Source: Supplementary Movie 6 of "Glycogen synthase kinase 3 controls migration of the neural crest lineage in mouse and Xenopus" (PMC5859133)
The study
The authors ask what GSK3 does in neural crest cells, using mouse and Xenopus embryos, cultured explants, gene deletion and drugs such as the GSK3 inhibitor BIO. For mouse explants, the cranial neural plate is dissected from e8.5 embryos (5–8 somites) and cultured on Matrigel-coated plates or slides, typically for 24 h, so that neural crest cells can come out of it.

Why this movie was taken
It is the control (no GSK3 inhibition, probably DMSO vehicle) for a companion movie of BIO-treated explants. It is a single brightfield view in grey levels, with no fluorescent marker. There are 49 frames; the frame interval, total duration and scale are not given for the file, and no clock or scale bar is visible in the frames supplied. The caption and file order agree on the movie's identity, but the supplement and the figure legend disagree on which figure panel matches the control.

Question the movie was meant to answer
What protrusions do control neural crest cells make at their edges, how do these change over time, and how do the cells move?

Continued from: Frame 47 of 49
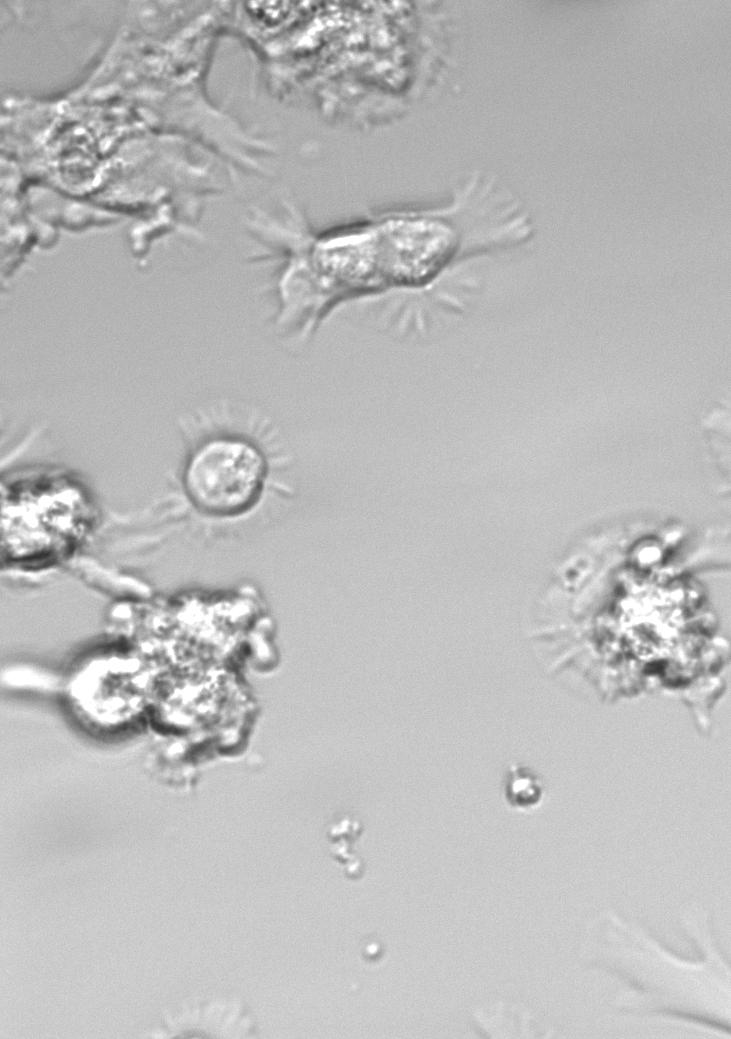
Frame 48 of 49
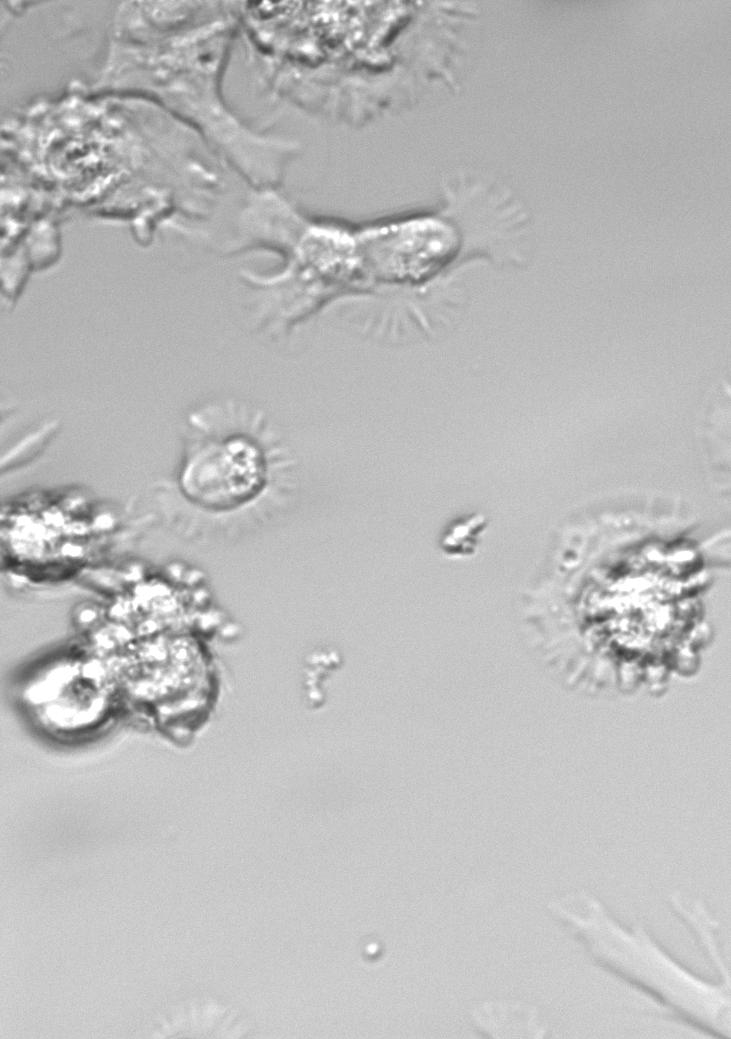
The middle cell and the lower-left group draw together as their link shortens to a stub and their bodies almost touch, supporting the idea of a contractile link. Myosin tension probably raises pressure in both: blebs stud the middle cell's facing side, and a new row of round blebs replaces the group's knobs. Contraction is uneven, though, since the group's lower cell smooths into a rounded edge. The neighbour's raised process pulls in completely, leaving a teardrop body, so it was another brief protrusion.

The small cell becomes asymmetric inside, with granules gathered away from the middle cell and a clear region, possibly the nucleus, on the near side. Its ribs still surround it, so this is not yet a polarised front.

Above, the upper pair broadens one end fan until it meets the upper-left group's lamella, and both persist at contact. Its opposite fan stays open, and the waist between its two bodies deepens, so the ends may be pulling against each other. The right-hand cell keeps its gap-facing lamella while its rear spike retracts and blebs crowd that side, showing front-rear polarity.

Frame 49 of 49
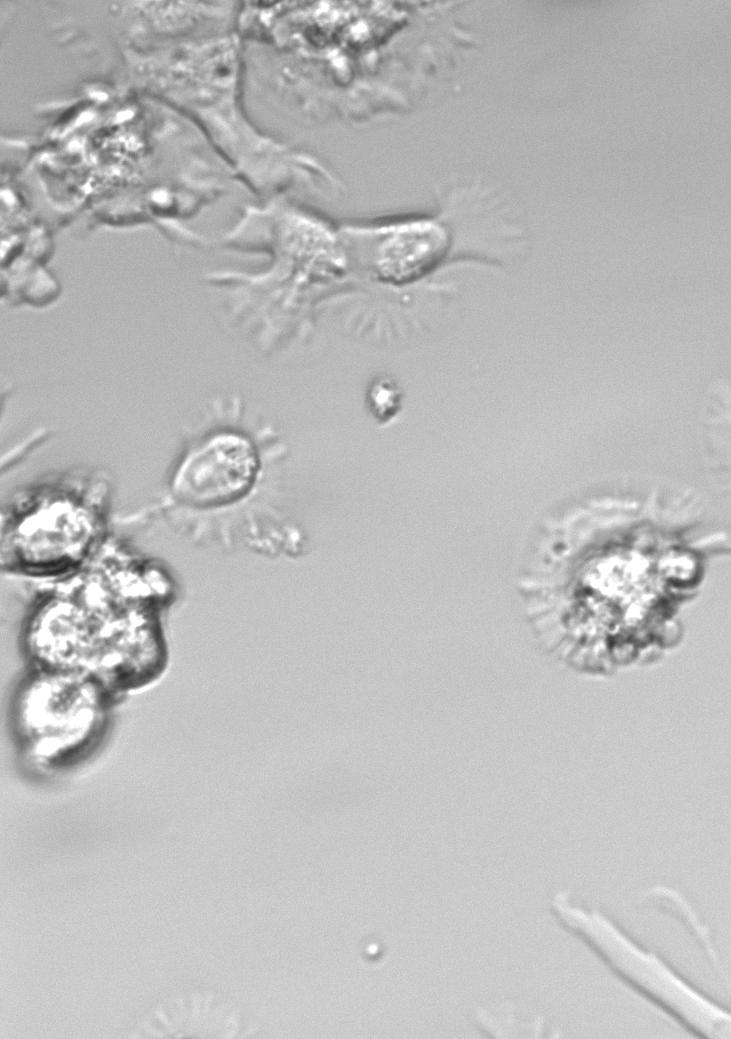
The middle cell and the lower-left group finish closing up: the stub between them is gone, and the group shifts until their bodies press together, as expected of a contractile link. The row of round blebs clears within one frame step, leaving a smoother outline and one large bulge, consistent with myosin-driven bleb retraction. The rounded neighbour swings to the group's far end and stays attached.

The small cell draws into a teardrop, its point continuing as a thin strand toward the middle cell while ribs remain elsewhere. Tension on that strand could shape it, so this is not clear self-polarisation. The granular cluster at its rim is probably a drifted particle, not a bleb.

The right-hand cell's body edges toward its broad lamella as its rear blebs diminish. Above, the upper pair's two bodies move apart, their centres now about 1.7 times as far apart as at frame 47, with a thin clear bridge between, so its opposite fronts probably pull it in two directions. Contact with the upper-left group persists, though the fan there narrows to spikes and the group's edge curls. The control ends as it began, with protrusion and contraction regulated locally.

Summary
These probable neural crest cells move by balancing actin-driven protrusion against contraction and adhesion that they control locally. In crest cells generally, branched actin pushes lamellipodia forward, integrins hold them and myosin pulls; none of these is labelled here.

At the start (frame 1), spread chains bear broad, ribbed fans beside rounded, spiky or blebbing cells. The tip cells' fans collapse by frame 3 and recover by frame 6, so rounding is reversible. The right-hand chain snaps between frames 6 and 7, and when its remainder recoils at frames 11–12 one chain cell probably stays behind with the tip cells. The isolated pair, first blebbing, spreads by frame 9 and pulls in its rear at frames 17–18. Another rear release, at frames 29–30, lets the lower pair's main body jump toward its fan. The lower-left group advances behind a lamella through frames 33–38, loses and briefly rebuilds its front at frames 41–43, then becomes a compact, thick-bodied cluster. The small cell stays ringed with ribs from frame 40, while an upper two-bodied unit leaves its neighbours at frame 46 and keeps fans at both ends through frame 49.

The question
The movie answers this partly. Control edges make broad, ribbed lamellipodia (frames 1, 20, 36), narrow stiff processes, short spikes, retraction fibres and round blebs (frame 44). Fans may last many frames or collapse within one step, and the same region can reform them (frames 41–44). Cells move in bursts when a rear releases (frames 17–18, 29–30) or more gradually behind a fan (frames 31–36). They also separate, rejoin and exchange neighbours, without a consistent shared direction. Speeds and lifetimes cannot be measured without time or scale, cell borders are uncertain where bodies overlap (the middle cell may be two), identity is unproven, and the effect of GSK3 inhibition requires the BIO movie.

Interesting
1. Single cells and small groups combine blebs on one side with a lamella on another (isolated pair, frames 15–18; right-hand cell, frames 48–49). This may reflect contractile rear–protrusive front polarity. The coexistence is clear; the mechanism is a guess. Image actin, myosin and Rac/RhoA biosensors, and inhibit myosin locally.

2. The small cell has a directed process while touching a neighbour (frame 36), but a nearly even ring of ribs after separation (frame 44), while the upper unit's two bodies stay joined, carry fans at opposite ends and move apart (frames 47–49). Contact may supply polarity, as it does in other crest cells, where N-cadherin contact favours Rac1 activity at the free edge (PMC2913244). Confidence is low: few cases, the strand could shape the small cell at frame 49, and the unit may be one cell with two nuclei. Separate many pairs by laser and track protrusion angles.

3. Contacts sometimes precede retraction but also persist (frame 49), and the middle cell's process shortens as it rejoins the group (frames 46–49). Adhesion and tension may decide whether cells repel or join. Confidence in the varied outcomes is high, in the cause moderate to low. Cut links to measure recoil, and perturb N-cadherin or myosin.

